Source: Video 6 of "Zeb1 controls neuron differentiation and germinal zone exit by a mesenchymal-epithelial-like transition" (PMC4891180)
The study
The authors purify granule neuron progenitors from the cerebellum of 7-day-old mice, introduce expression plasmids by nucleofection, and test how Zeb1 and genes related to it affect differentiation, cell shape and migration.

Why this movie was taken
It belongs to a set of time-lapse recordings of dissociated cultures comparing control cells, cells over-expressing Zeb1, and cells over-expressing Zeb1 together with one added gene. Here the cells over-express Zeb1 and also receive Pard3a, a cell polarity protein. Centrin2-Venus (green) marks the centrosome as a small bright spot and also shows the cytoplasm more faintly; H2B-mCherry (red) marks the nucleus. Single panel, spinning disk confocal microscope. The printed clock (hours:minutes:seconds) runs from 00:13:13 to 01:43:12 over 46 frames, which works out at about 2 min per frame. Scale bar 10 µm.

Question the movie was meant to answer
In cells with both Zeb1 and Pard3a, what shape do the cells have, do they move, and how do the centrosome and nucleus behave over time?

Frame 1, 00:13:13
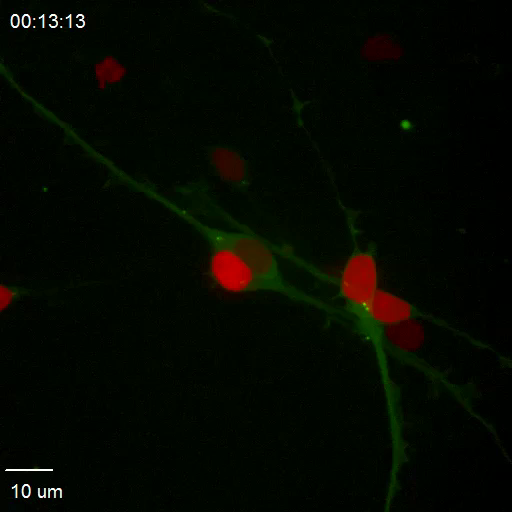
These are granule neuron progenitors and their young neurons, taken from the postnatal cerebellum and grown without the tissue around them. In a differentiating granule neuron, other work shows a cycle of two-stroke migration: actomyosin and microtubule motors draw the centrosome into the swelling at the base of the leading process, then the nucleus is pulled after it. Pard3a's polarity complex helps coordinate this. In epithelia, Zeb1 represses polarity genes, so high Zeb1 might be expected to hold progenitors in an unpolarised, immature state. The movie asks what cells with high Zeb1 do when Pard3a is supplied.

At the start, several cells already look polarised. The pair of somata near the centre gives rise to a long, smooth process on one side and another toward the neighbouring cluster, a spindle-like, bipolar arrangement, although overlap hides which cell owns which process. Centrin2-Venus marks a centrosome beside the nuclei, where the long process leaves the soma. In the cluster of three nuclei, centrin spots sit close to the nuclei and near the base of a thick process. H2B-mCherry shows smooth, oval interphase nuclei in these cells, none in mitosis. Centrosomes are therefore placed as they would be before a stroke, but one frame cannot show movement.

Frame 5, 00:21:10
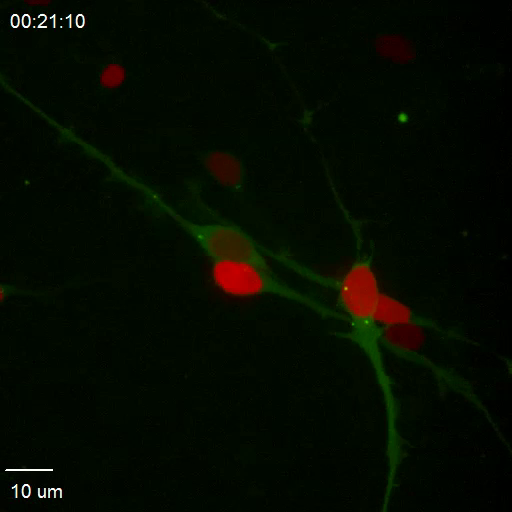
In the central pair, one neuron is now migrating with its centrosome in the lead, which partly settles whose process is whose. Its weakly H2B-labelled nucleus slides past its neighbour and advances about 5 µm toward the long process in 8 min. The centrosome at the process base advances about 4 µm, so both move together and the nucleus closes the gap slightly. Dynein pulling on microtubules, with actomyosin, probably drives this. The brighter nucleus does not follow; it stays in place, lengthens and turns its long axis toward the opposite process. Farther along the leading process, a small centrin spot travels about 7 µm outward, perhaps a centrin-containing particle rather than a centrosome.

In the cluster, the uppermost nucleus moves 2–3 µm toward the thick process, whose base extends thin protrusions. One centrin spot leaves its partner and crosses over that nucleus to its far edge, while the other stays near the process base. They probably belong to different overlapping cells, although separation of a duplicated centrosome remains possible.

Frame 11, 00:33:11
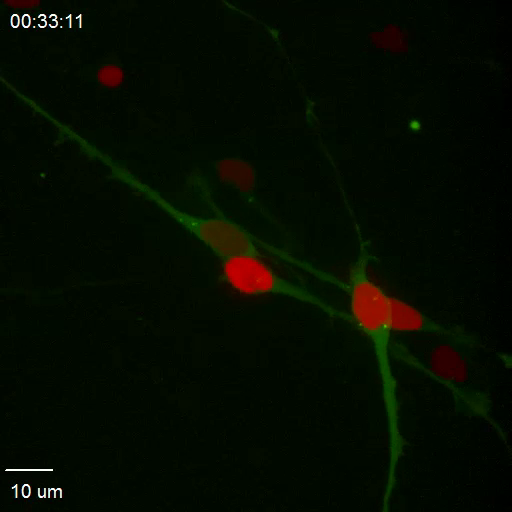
The cluster's uppermost neuron completes a short nuclear advance, then pauses, the stop-and-go pattern of granule neuron migration. Its nucleus and centrosome each move 3–4 µm toward the thick process in about 4 min, with the centrosome just ahead. The nucleus then nearly stalls, while the centrosome slips back to its edge. The broad process base narrows and loses its side protrusions, and a cytoplasmic tail forms behind the nucleus. Actomyosin contraction probably helps pull the soma forward. The bright centrin spot at this nucleus's far edge fades to about a quarter of its strength between 00:23 and 00:25 and stays dim, while this neuron's own centrosome keeps its brightness. It has probably dropped out of the focal plane or behind the nucleus, so this interval cannot tell overlapping cells from a separating centrosome.

The dim neighbouring nucleus travels farthest, about 11 µm in 12 min with one pause. A swelling in the adjacent process moves ahead of it, but their common ownership and the centrosome's position are unclear.

In the central pair, the nuclei slide further apart, about 2 µm each. The distal centrin spot has probably returned toward the process base, suggesting bidirectional transport. Above them, another nucleus follows its centrosome by about 3 µm. Several Zeb1 plus Pard3a cells are therefore motile.

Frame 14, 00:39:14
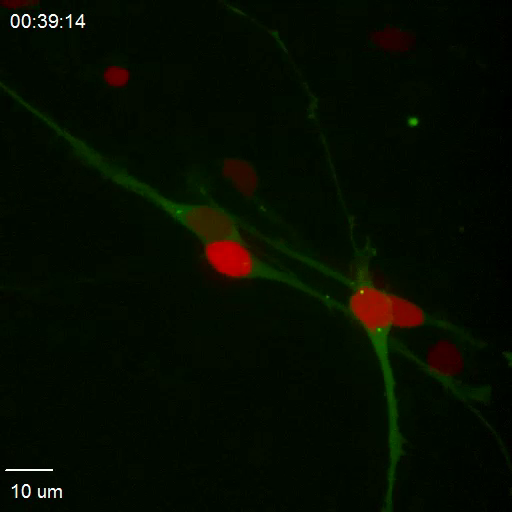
The central pair now migrates in one direction. The dim nucleus and its centrosome each advance about 4–4.5 µm toward the long process in 6 min, keeping their spacing, so nuclear and centrosomal movement stay coupled. The brighter nucleus reverses its earlier drift and travels about 5 µm the same way, either under its own motors or pulled by adhesion to its neighbour.

Above them, the centrosome advances about 3 µm while its nucleus advances only about 1 µm. The widening gap fits the first stroke of the two-stroke cycle.

In the cluster, the uppermost nucleus and leading centrosome briefly lurch forward, then recoil with almost no net gain, suggesting traction that was not held. A bright centrin spot comes back into view at 00:37 at this nucleus's rear edge, about 2–3 µm from where one faded at 00:25, and is probably the same one. It holds its place while the nucleus lurches and recoils past it, which favours a second, overlapping cell as its owner. Another spot travels about 9 µm along the process toward the bright nucleus; whether it is a centrosome or a transported particle is unclear. The previously fast dim nucleus nearly pauses.

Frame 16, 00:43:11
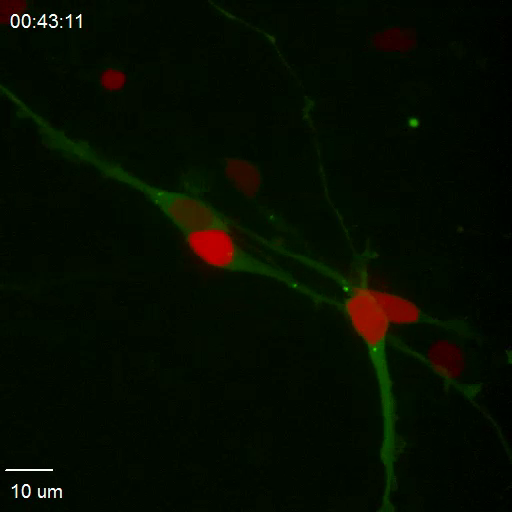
The neurons speed up, and the cluster now resolves into two cells moving apart. The overlying neuron's centrosome advances about 4 µm into the thick process, mostly in the last 2 min. Its nucleus moves 2 µm and tapers toward it, as expected if motor-driven pulling through the microtubule cage deforms the nucleus. The other spot slips off this nucleus into the process facing the central pair, moving about 3.5 µm, while the nucleus behind shifts 2 µm the same way. It is therefore probably that neuron's centrosome, which strengthens the case for overlapping cells.

In the central pair, both nuclei and the leading centrin spots advance 4–5 µm in 4 min, faster than before. The leading process's swelling also moves outward. The centrin spot behind the bright nucleus travels about 7 µm, gaining on it; its identity remains unclear.

The neuron above remains mid-cycle: its centrosome advances another 2.5 µm while its nucleus barely moves, so coupling lags in this cell.

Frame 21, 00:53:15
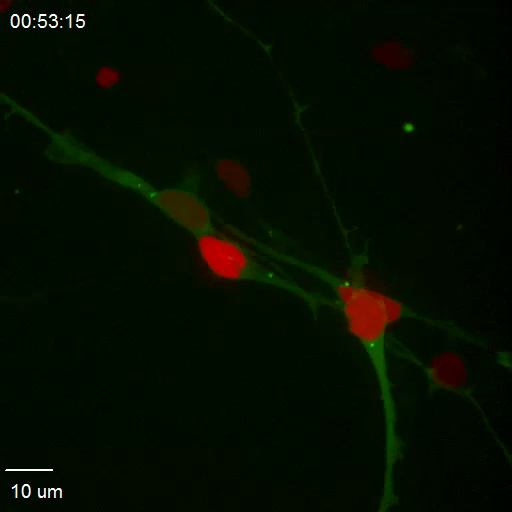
Nucleus and centrosome come together in the cluster's underlying neuron, as expected of a second stroke. Its nucleus slides about 3–4 µm beneath its neighbour, and a tapered tip emerges beside the centrosome. Shortly before, that centrosome advanced about 4–5 µm into the process, then sprang back, probably under elastic or opposing motor tension. This strengthens its assignment to this neuron. The overlying neuron pauses and its nucleus rounds up, suggesting that pulling force has eased.

The central pair's shared direction does not last. The dim nucleus gains at most 1–2 µm, mostly by lengthening, while one leading centrin spot moves about 4 µm ahead, leaving another beside the nucleus. The bright nucleus retreats about 3 µm, uncovering the contact between them. The spot behind it first moves away, then travels about 11 µm toward it in 4 min; this could be a mobile centrosome or motor-driven cargo.

Above them, the nucleus stays almost still while its presumed centrosome moves another 3–4 µm away, to about 14 µm from the nuclear centre. No second stroke follows, so a pending nuclear advance, or that pairing, now looks doubtful.

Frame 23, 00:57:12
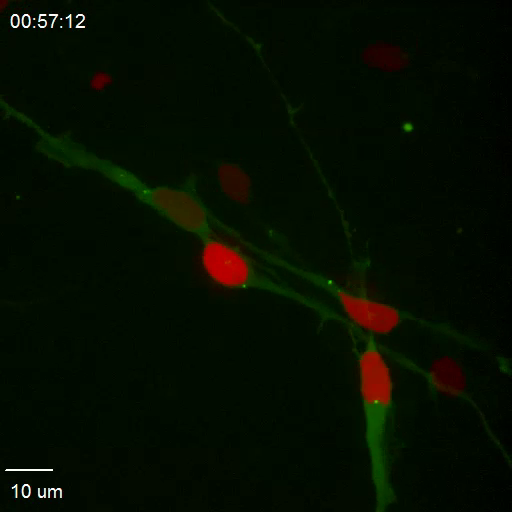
The overlying neuron breaks its pause with the fastest nuclear stroke so far. Its nucleus travels about 12–13 µm in 4 min, accelerating in the second half, while the centrosome, in the lead, advances about 12 µm and ends against the front of the nucleus. The nucleus narrows and elongates as it enters the process, and cytoplasm tapers behind it. This fits dynein pulling from the front, with actomyosin probably squeezing or drawing the soma forward.

Now separated, the two cluster nuclei each have their own centrosome, essentially confirming two overlapping cells. The underlying neuron is in the opposite phase: its centrosome advances about 3 µm in the last 2 min while its tapered nucleus stays put.

In the central pair, the spot behind the bright nucleus moves about 5 µm to the nuclear edge and stops there, as a centrosome would. A fainter, more diffuse centrin cluster has lain over this nucleus from the start, however, so the compact spot could be a second centrosome, a separated centriole or cargo arriving beside it. The dim nucleus gains at most 1 µm. These Zeb1 plus Pard3a cells therefore migrate vigorously, each on its own timing.

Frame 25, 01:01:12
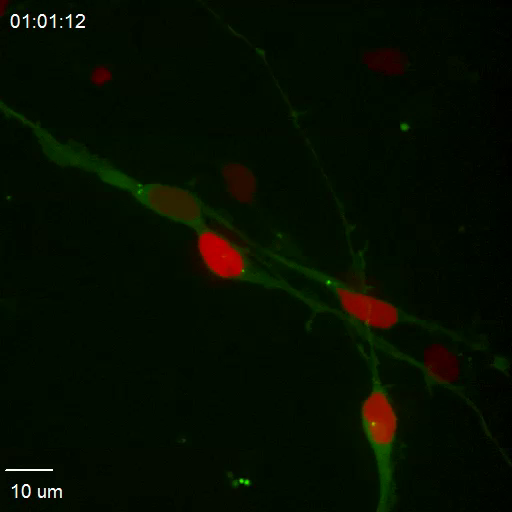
The overlying neuron's stroke ends with its nucleus catching up with its centrosome and its leading edge passing it. The nucleus travels about another 7 µm in the first 2 min, then only about 1.5 µm, while the centrosome advances about 4–5 µm and stops. The centrosome now lies over the nucleus, several micrometres behind its front. Pulling at the centrosome alone would not carry the nucleus past it, so motors acting on microtubules that reach farther ahead, or actomyosin, probably contribute; in other work on granule cells, Nesprin-2 links both dynein and kinesin-1 to the nucleus for its migration (PMC11310688). The nucleus loses its squared-off front and shortens by about 1 µm as it slows, suggesting that the pull is easing, while the cytoplasm behind it is drawn into a thin, branched trailing process.

The underlying neuron stays poised: its centrosome holds ahead of a tapered, almost stationary nucleus, so its forward stroke has not yet followed.

In the central pair, the dim nucleus gains about 1.5 µm, and two centrin spots now sit close together at its front. The outlying spot may have returned, or two centrioles may have become resolvable. The bright nucleus moves about 2 µm toward its neighbour with its compact centrin spot still trailing, so a leading centrosome may not be required for every nuclear shift.

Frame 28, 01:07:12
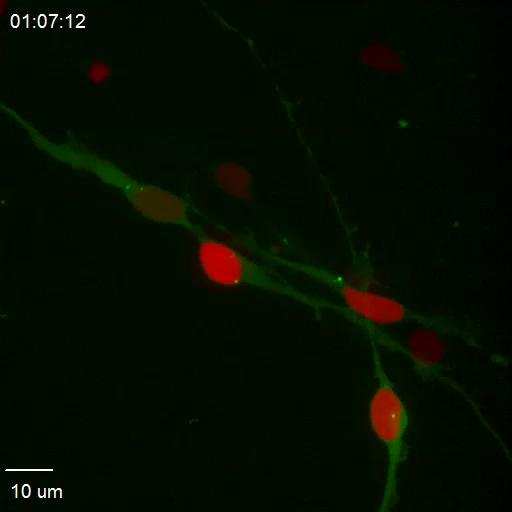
The overlying neuron's stroke is followed by recoil. Its nucleus creeps forward about 2.5 µm, then springs back about 3.5 µm in the last 2 min. Its centrosome recoils too, having crossed to the other side of the nucleus. The soma probably overshot and was drawn back by elastic tension or weakened forward traction; nuclear rotation could explain the crossing.

The underlying neuron abandons its poised stroke for now: its centrosome retreats about 2 µm with its tapered nucleus, so a leading centrosome does not guarantee nuclear advance. Beside it, the dim nucleus moves about 4 µm back toward the others, accelerating.

In the central pair, the dim nucleus advances about 3 µm in 4 min, then stops as its two centrin spots separate to about 2.5 µm. The bright nucleus follows at first, then reverses toward its own centrosome, stretching the neck between the somata. That centrosome had already stepped about 1.5 µm away, so my "trailing" centrosome may actually mark this neuron's preferred direction, with its neighbour dragging it the other way.

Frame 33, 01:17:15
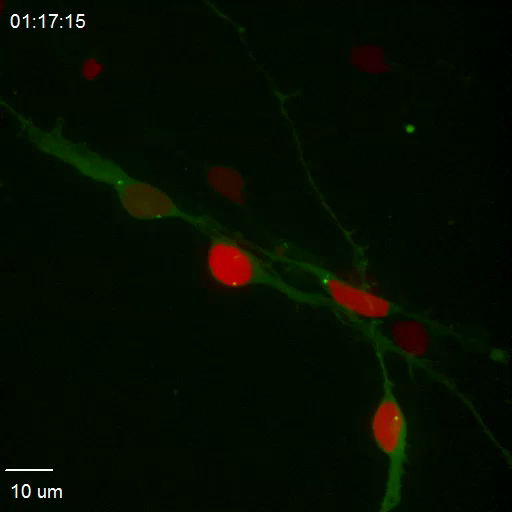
The underlying neuron now makes the stroke it had been holding, though a modest one. Its nucleus slides about 3.5 µm toward the central pair, perhaps half of it shared with a shift of the whole field, and first closes about 2 µm on its centrosome. In the last 4 min the centrosome advances about 3 µm while the nucleus keeps following, its tapered tip almost touching it. The earlier retreat therefore delayed this stroke rather than cancelling it. The dim neighbour moves about 4 µm the same way.

The overlying neuron recoils another 2 µm, then advances 4–5 µm in 6 min. Its centrosome gains less and ends behind the nuclear centre, again suggesting force beyond centrosomal pulling, perhaps actomyosin or microtubules reaching farther ahead.

The central pair separates by about 4 µm. The bright nucleus moves 2 µm toward its compact centrin spot, draws level, stops and rounds up, supporting that spot as its direction marker. The dim nucleus advances about 2.5 µm, mostly at the start and end. One centrin spot keeps the lead. A second appears beside it at the front flank of the nucleus at 01:15 and lies at the nuclear rear 2 min later, so it has probably slid around the nucleus from the front. That suggests two separable centrin bodies within this neuron rather than a stray particle from a neighbour.

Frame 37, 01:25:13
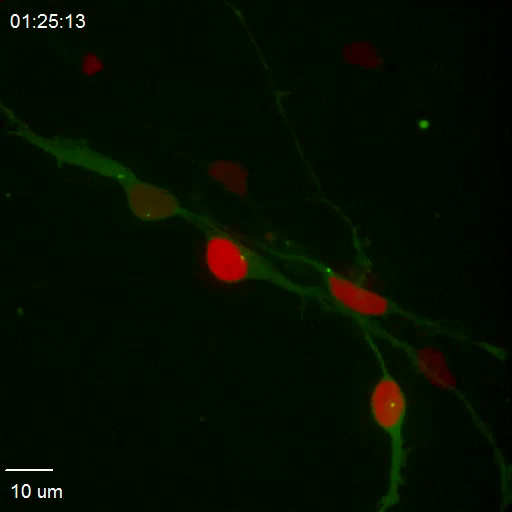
The dim neighbour makes the most abrupt move of this interval. After about 6 min nearly still, its nucleus travels about 8 µm in 2 min away from the cluster, reversing its earlier direction. It elongates and tapers along the process there, as expected of a nucleus pulled or squeezed by motors, though no centrosome can be assigned to it.

In the central pair's bright neuron, the nucleus hardly moves while its compact centrin spot travels about 5–6 µm around it in the last 4 min, first to the base of the process toward the cluster, then along the nuclear edge to meet the fainter centrin cluster. Both now lie on the side facing that process, where the compact spot had lain until about 01:05. The neuron is probably restoring its polarity toward the cluster, away from its dim partner. That partner's nucleus slips back about 2 µm while its leading centrosome holds, widening their gap; its second centrin spot now lies over the nucleus.

The underlying neuron rests, its centrosome having stepped only about 1.5 µm ahead. The overlying neuron recoils steadily by about 4 µm. Its nucleus rounds up, its leading process thins and its centrosome retreats less, ending over the nuclear centre. Forward traction has probably weakened.

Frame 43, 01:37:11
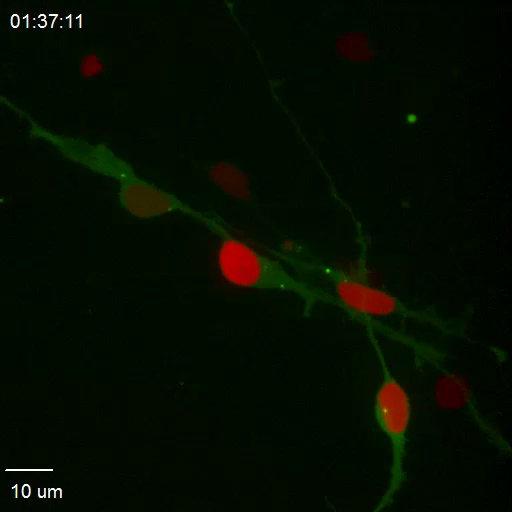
The bright neuron of the central pair now starts migrating toward the cluster, with its centrin on that side. Its nucleus sets off first, after about 4 min of rest. Its compact centrin spot, after shuttling along the nuclear edge, then jumps about 6 µm into the process between 01:33 and 01:35 and stops in the widened process base, while the nucleus keeps creeping, about 2.5–3 µm in all. That resembles the first stroke, with traction probably already acting on the soma. The fainter centrin cluster stays close to the nucleus, so the jump could instead be one centriole or a particle leaving.

Its dim partner advances about 1.5 µm the opposite way, closing on a stationary leading centrosome. Its other spot slips across the nucleus to the rear neck, so it does not direct this advance.

The underlying neuron's nucleus drifts back about 1.5 µm from its fixed centrosome. The fast dim neighbour continues about 6 µm, slowing and rounding as its stroke ends. The overlying neuron's recoil ends; its nucleus regains about 2 µm in the last 4 min, while its centrosome crosses sideways without leading.

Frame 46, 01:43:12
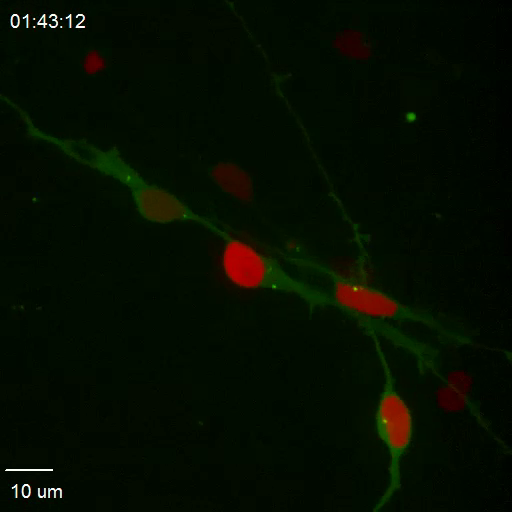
Centrosomes pull back toward their nuclei, and several strokes fail to hold. In the underlying neuron, the centrosome retreats about 7 µm, fastest in the first 2 min, ending over a nearly stationary, slightly lengthened nucleus. It has probably lost its hold in the leading process. In the bright neuron, the jumped centrin spot comes back to within about 2–3 µm of the nucleus, which gains only 1 µm. This suits a mobile centrosome better than a departing particle, but the fainter centrin cluster still sits at the nuclear edge, so which of the two organises the cell stays open. Its dim partner's nucleus slips back about 3 µm; the leading centrosome yields half that, and its process swelling thins and splits into strands.

Only the overlying neuron surges: its nucleus advances about 5 µm between 01:39 and 01:41 with its centrosome alongside, moving nearly as far, and both then recoil about 2 µm.

The fast dim nucleus suddenly looks two-lobed where a process crosses it: constriction, overlap or division remain possible.

Overall, these Zeb1 plus Pard3a cells are polarised and motile, but their strokes are intermittent and reversible.

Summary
In other work, granule neurons migrate by moving the centrosome into the leading process and drawing the nucleus after it, using dynein and actomyosin. These Zeb1 plus Pard3a cells show parts of that cycle. They already bear long, mostly bipolar processes at 00:13. The dim neuron of the central pair follows a leading centrin spot about 20–25 µm along its process by 01:17, then loses about 3 µm by the end. The cluster resolves into two overlapping neurons. The overlying one surges 12–13 µm between 00:53 and 00:57 behind its centrosome, and its nuclear front then passes the centrosome by 01:01. It ends about 30 µm from its starting place despite recoils. The underlying neuron's centrosome leads by 00:57, but its nucleus makes a modest, sustained advance only around 01:17, and its centrosome retreats by 01:43. The bright central neuron turns back toward the cluster after 01:17, yet moves only a few micrometres overall. Strokes are therefore intermittent, individually timed and reversible.

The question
The cells are elongated and mostly bipolar, and several migrate, some over 20 µm in 90 min. Centrosomes often lead (00:39, 00:57), but a nucleus can also catch and pass one (01:01), and both recoil (01:07, 01:43). The overlying nucleus narrows during its main stroke and rounds up in pauses. The movie answers clearly for shape and movement, and partly for centrosome–nucleus coupling, because overlap and extra centrin spots obscure some pairings. The field itself shifts by 1–2 µm within intervals and up to about 4 µm overall, so small moves deserve caution. The behaviour is consistent with Pard3a restoring polarity and motility. In the study's companion recordings, control cells also bear long neurites, whereas most Zeb1-only cells are broad, with short, branching protrusions and centrosomes beside or over the nucleus. This field looks like the former, but one field per condition, with neither Zeb1 nor Pard3a visible, cannot by itself prove rescue.

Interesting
1. The overlying nucleus's front passes its centrosome by 01:01, and by 01:17 its centre has passed it too. Microtubules reaching beyond the centrosome, with dynein and kinesin-1 linked to the nucleus by Nesprin-2 as in other granule cells (PMC11310688), or rear actomyosin, may move it. I am confident of the passing, not its cause. Test: image myosin II and microtubules, and inhibit myosin or dynein acutely.

2. The bright neuron holds a compact, mobile centrin spot and a fainter cluster over its nucleus. The compact one arrives along the process from the cluster by 00:57, slips to the flank around 01:07, and returns to that process with the faint cluster by 01:25, before the nucleus starts toward the cluster. Meanwhile a thin neck stretches to its departing partner, so adhesive tension could delay or redirect polarity. The movements are clear; which spot is the centrosome, and the mechanical link, are guesses. Test: stain for pericentrin, and cut the neck by laser or disrupt cadherin adhesion.

3. The dim partner's second centrin spot slides from the front of its nucleus (01:15) to the rear (01:17), crosses over it and sits in the rear neck from 01:31, while the first keeps the lead. Its path makes a neighbour's spot unlikely. This could mean separated centrosomes in a cell that has not left the cycle, which would be notable with high Zeb1, two split centrioles, or a particle. Confidence in the identity is low. Test: stain for γ-tubulin and cell-cycle markers, with a single-cell membrane label.

